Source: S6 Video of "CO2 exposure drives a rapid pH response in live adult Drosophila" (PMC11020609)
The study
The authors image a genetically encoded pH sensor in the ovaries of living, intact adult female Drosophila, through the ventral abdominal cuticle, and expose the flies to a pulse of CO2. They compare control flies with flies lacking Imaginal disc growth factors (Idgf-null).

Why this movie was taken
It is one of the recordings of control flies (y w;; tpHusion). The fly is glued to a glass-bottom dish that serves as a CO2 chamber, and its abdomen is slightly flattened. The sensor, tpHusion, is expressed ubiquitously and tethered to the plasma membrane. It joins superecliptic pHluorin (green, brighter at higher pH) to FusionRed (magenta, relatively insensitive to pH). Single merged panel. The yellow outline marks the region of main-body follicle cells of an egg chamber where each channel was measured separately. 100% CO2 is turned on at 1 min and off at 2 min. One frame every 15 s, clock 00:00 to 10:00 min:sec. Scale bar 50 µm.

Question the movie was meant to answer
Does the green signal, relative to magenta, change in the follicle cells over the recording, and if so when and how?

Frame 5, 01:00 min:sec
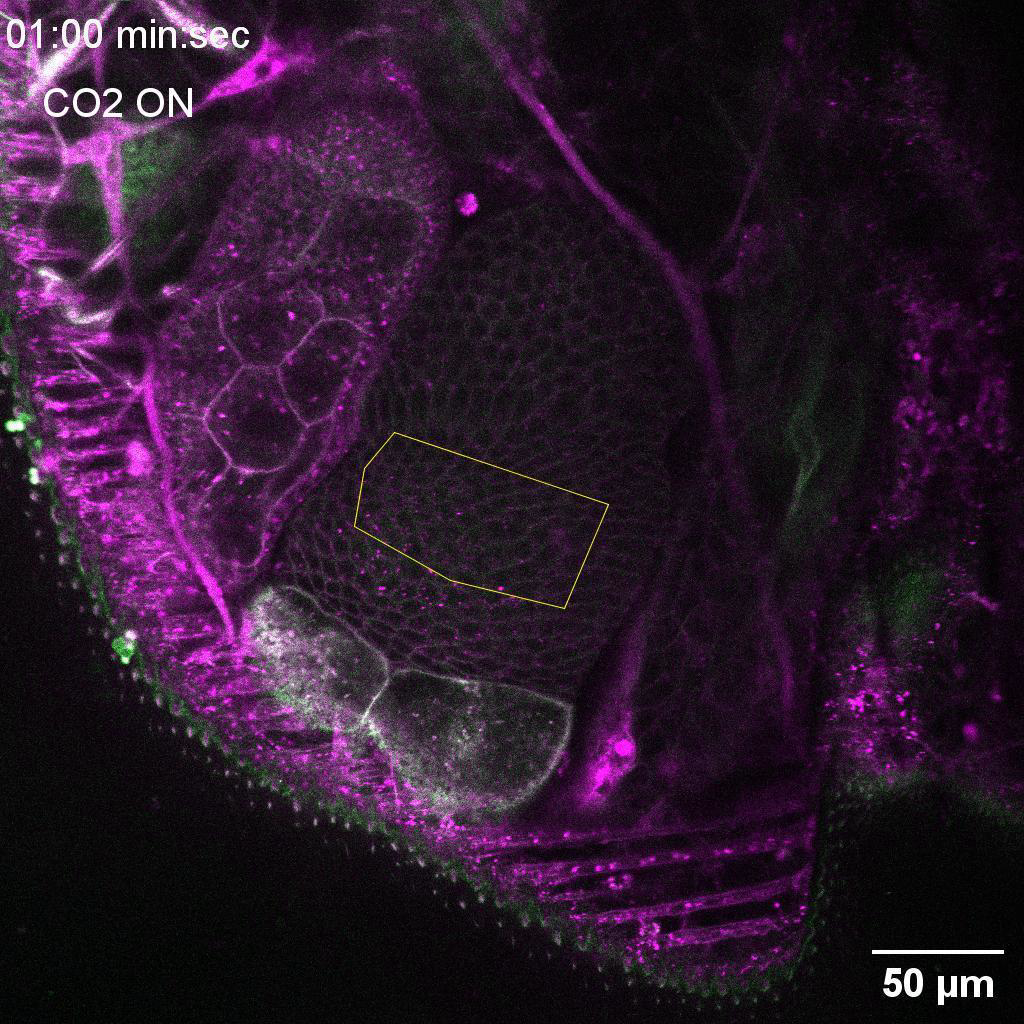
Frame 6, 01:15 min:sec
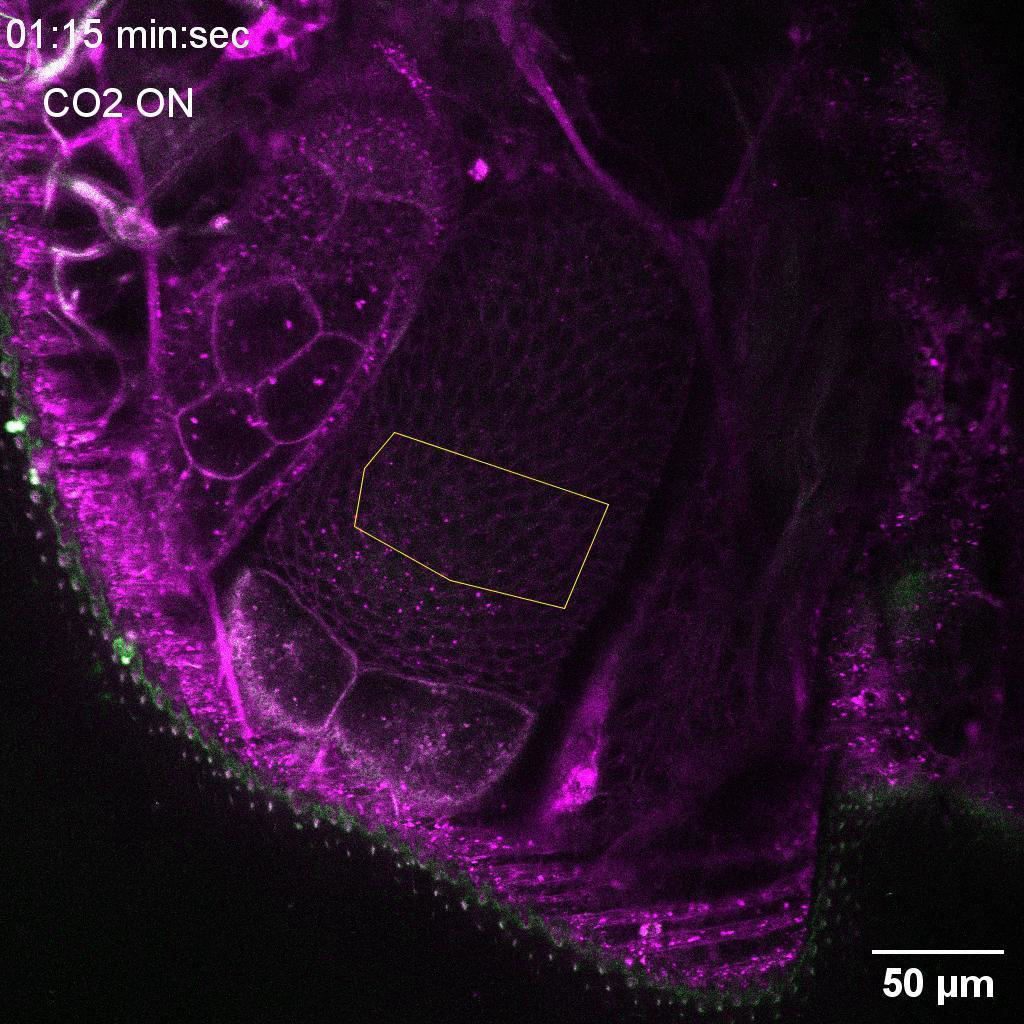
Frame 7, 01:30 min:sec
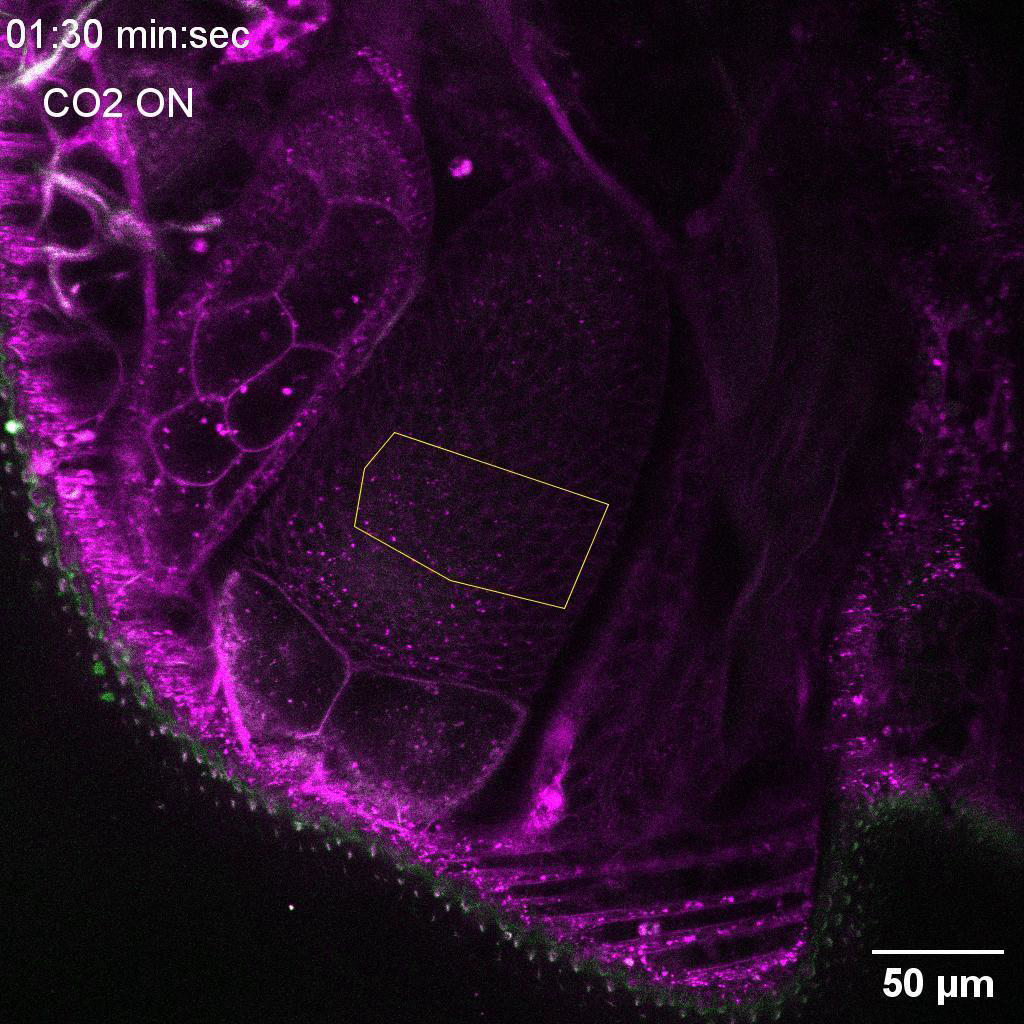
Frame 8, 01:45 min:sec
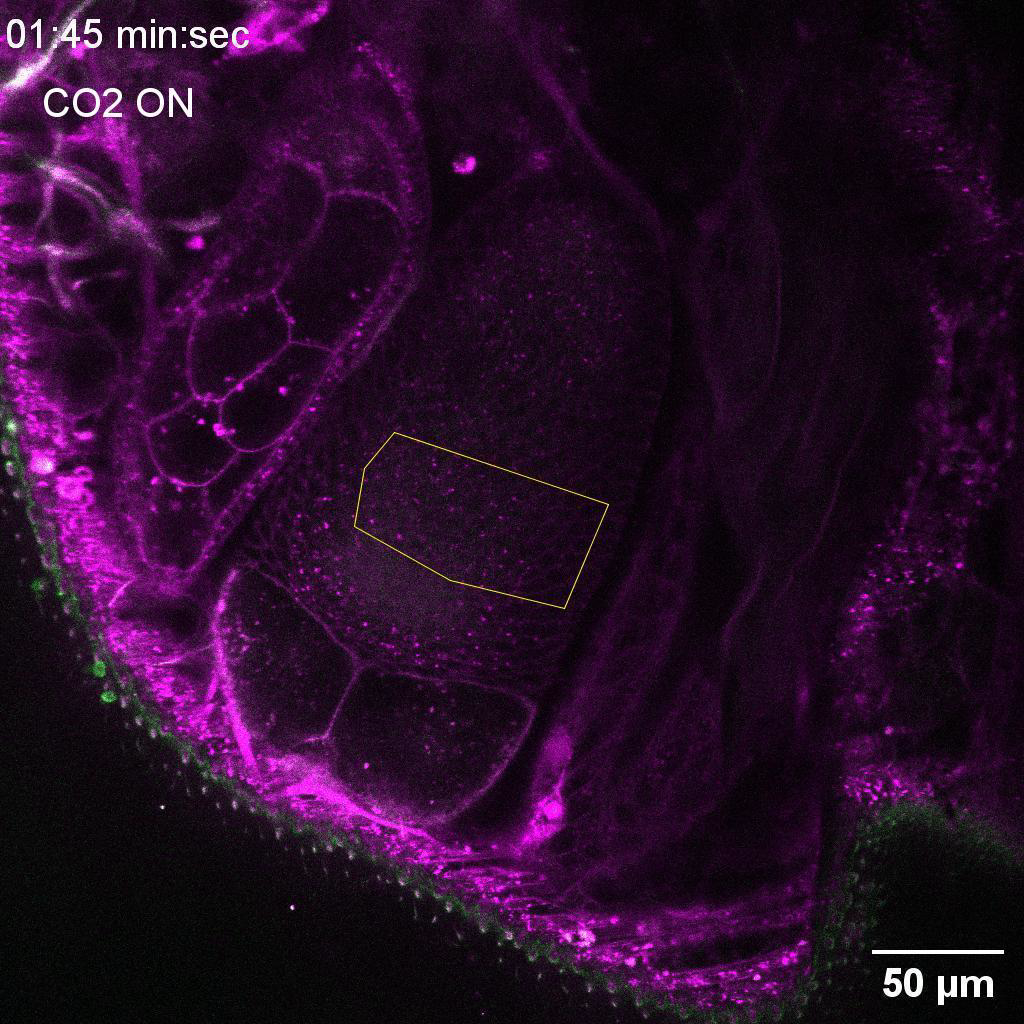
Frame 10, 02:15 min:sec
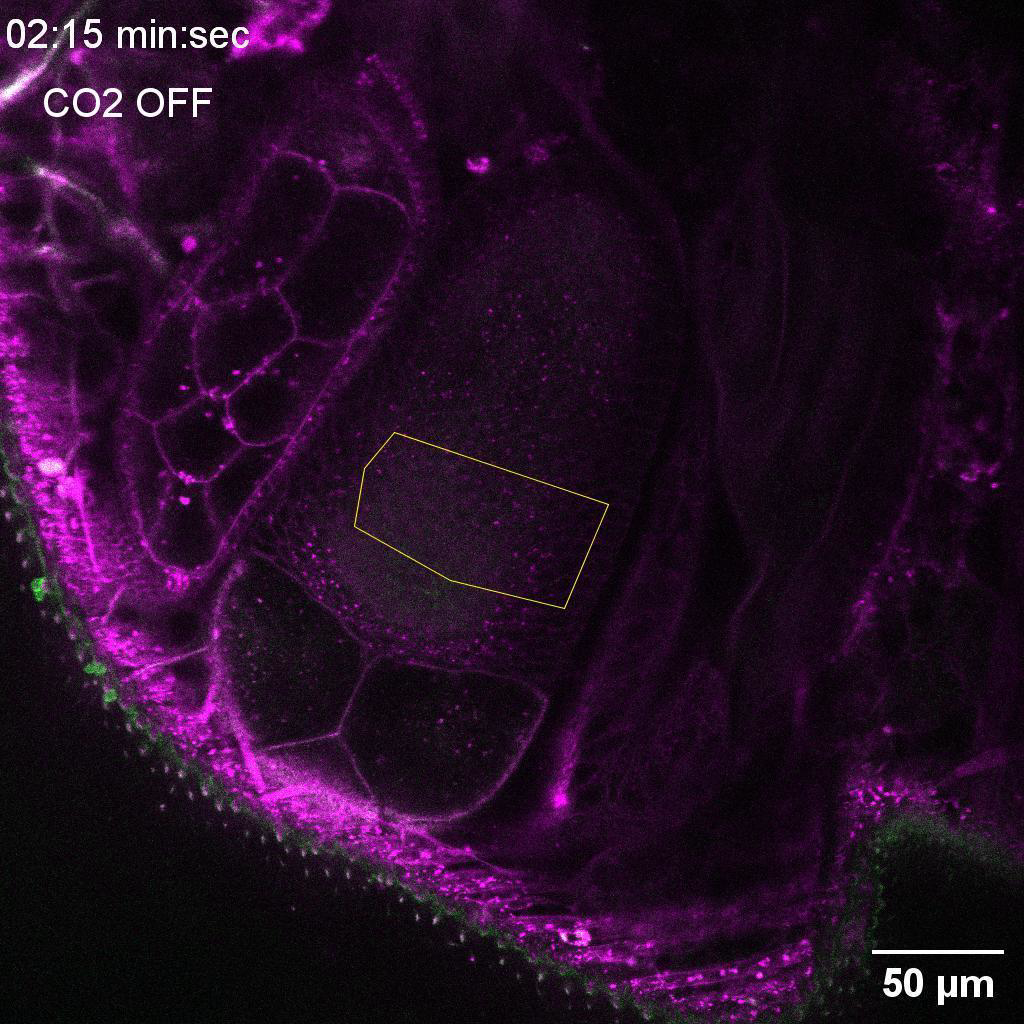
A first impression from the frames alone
Very different tissues recover almost in lockstep, which suggests that clearance from the whole animal, not follicle-cell acid extrusion, sets the recovery rate. Seen: both groups of nurse cells and the off-haze follicle cells reach about 40% of their resting pHluorin-to-FusionRed ratio at 03:00, about half at 03:30 and about three quarters at 04:30. Their cell size, stage and resting ratio differ greatly. Loss of pHluorin takes one to three frames, while the return takes about four minutes. Established: CO2 hydration is reversible, and cell-intrinsic extrusion normally varies with cell type and surface-to-volume ratio. Inference: a shared slow step, such as chamber washout, spiracle opening, ventilation or hemolymph bicarbonate, probably controls recovery. If so, a genotype difference in recovery need not be a follicle-cell pH phenotype. It could arise in tracheae, cuticle or breathing, which matters for the Idgf-null comparison.

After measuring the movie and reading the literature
Different fly tissues recover together after a CO2 pulse
After a one-minute CO2 pulse, measurable tissues within each of 5 of 6 flies regained their pH signal at similar but not identical speeds, which fits a step shared by the whole fly or chamber, though what that step is was not tested.

The cause proposed by the first reader cannot be tested in these movies: nobody measured CO2 in the chamber or the airways, the sensor is uncalibrated, and there is no isolated-ovary control. What can be tested is whether tissues recover together.

When a living fly is flooded with CO2, its cells turn acid within seconds and need minutes to recover. The paper measures this in follicle cells and explains the slow return by ion transport. In this movie, 8 of 9 regions were usable, and follicle cells, young nurse cells, striated tissue, muscle and body wall half-recovered 1.8 to 2.4 minutes after CO2 was switched off. That is similar, but the differences exceed fitting noise. The quoted 40, 50 and 75 per cent depend on background subtraction; most tissues came out nearer 0.2, 0.35 and 0.65 of rest. The fast fall and slow return are confirmed.

If a shared step sets the pace, tissues in one fly should agree while flies differ. In 5 of 6 flies usable regions lie within 1.1 to 1.4 fold of each other, whereas fly means run from 0.94 to 2.05 minutes. Between-fly variance is 57-71% of the total for 28 usable regions, and survives leaving out any one fly (0.46-0.86). Several results go against it. S20 ranges over 2.25 fold, though it moves badly. With no region excluded, the share drops to 23-29%. Within the three Idgf-null flies, green alone gives only 7%. Focus does not readily explain the agreement: the return of the pH-insensitive red does not predict the return of the ratio (r=-0.06), though red clusters weakly by fly too.

Gas clearance is a plausible shared step. The Methods describe manual switch-off with no air flush, and the authors say recovery includes chamber clearance. A toy model with assumed constants reproduces the S6 and S1 times with 30-45 second washout and no ion pumping; S7 and the null flies need faster washout. That shows the idea is sufficient, not that it is right. A body-wide recovery from anoxia would look the same, and some cell-intrinsic difference must remain.

Whether this matters for the reported Idgf-null difference (3.2 versus 4.7 minutes, Fig 2D) is open: I opened three flies per genotype and did not test it. Tracheal loss of some Idgfs impairs larval airways, which makes an airway route conceivable, no more.

The paper does not use another tissue as an internal control. What remains is a modest caution: other tissues in its 22 movies could serve as one, ideally alongside chamber CO2 measurement and rapid exchange on isolated ovaries.

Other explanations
(1) Cell-intrinsic acid extrusion, the authors' account (about 20%). For: standard physiology; real within-fly differences of 1.1-1.4 fold; S20. Against: unrelated tissues would need similar rates that covary across flies.
(2) Shared cell-side cause, such as temperature, genotype throughout the animal, or recovery from anoxia (100% CO2 removes oxygen) (about 13%). For: predicts the same agreement within flies and differences between them. No test here separates it.
(3) Measurement artefact: common focus shift, motion, bleaching, shared sensor nonlinearity, or my exclusion rule (about 12%). For: red fell to 0.5-0.7 of rest in several regions, red clusters weakly by fly (ICC 0.31), and the clustering drops without exclusions. Against: red return time does not predict ratio return time (r=-0.06), and 11 regions with red dips under 20% still range from 0.90 to 1.96 min across flies. The assay does resolve different times.
(4) Session or chamber differences, a sub-case of the favoured account: S2 is a 512-pixel, 5-s-interval recording.

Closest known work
Nearest opened: PMC11020609 (source). Same flies, pulse and slow recovery, with chamber clearance noted. Left as new: comparison of several tissues within each fly, in 6 of its 22 movies.
PMC7021318 (tpHusion; opened, keyword passages): sensor and nigericin calibration in discs; no whole-fly CO2 kinetics in the passages read.
PMC7414880 (opened, keyword passages): tracheal knockdown of idgf1, idgf3, idgf6 impairs airway integrity in embryos and larvae; no adult CO2 or pH in passages read.
PMC2092388 (opened, keyword passages): whole-fly CO2 output and spiracle control around anoxia, with CO2 stored in hemolymph and tissue; no tissue pH.
PMC7341674 (opened, keyword passages): follicle-cell pH with ion-transport inhibitors; no gas pulse in the passages read.
PMC4738247, PMC4302609: abstract only.
That tissue pH follows gas exchange is textbook physiology. I found no multi-tissue pH recovery comparison in one live fly, but the search covered titles and abstracts only.

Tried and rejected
High-pass and membrane-minus-cytoplasm ratios: too noisy when follicle membranes left focus, and they did not reproduce the agreement. Exclusion rule (red 0.45-1.6 of rest, saturation <10%, drop below 0.6 of rest) removed 9 of 37 regions: large nurse cells S6; upper nurse cells and body wall S1; sheath and left tissue S7; fat S2; lower chamber S15; lower follicle cells, lower chamber and upper-left epidermis S20 (10 with one S20 region that never gave a finite time). The rule was chosen after seeing a check, so it is not blind; with no exclusions ICC is 0.29/0.23. Some excluded regions were clearly invalid (red changed 4-17 fold in S20's lower chamber), others agreed with their fly. Regions are fixed polygons drawn by eye, untracked and not independent. Log-pH slopes ran from 0.16 to above 1 per min within one fly, depending on offset, and were dropped. A check ended in a script error in its summary; the printed region values stand and were re-analysed in checks. Genotype was not tested.

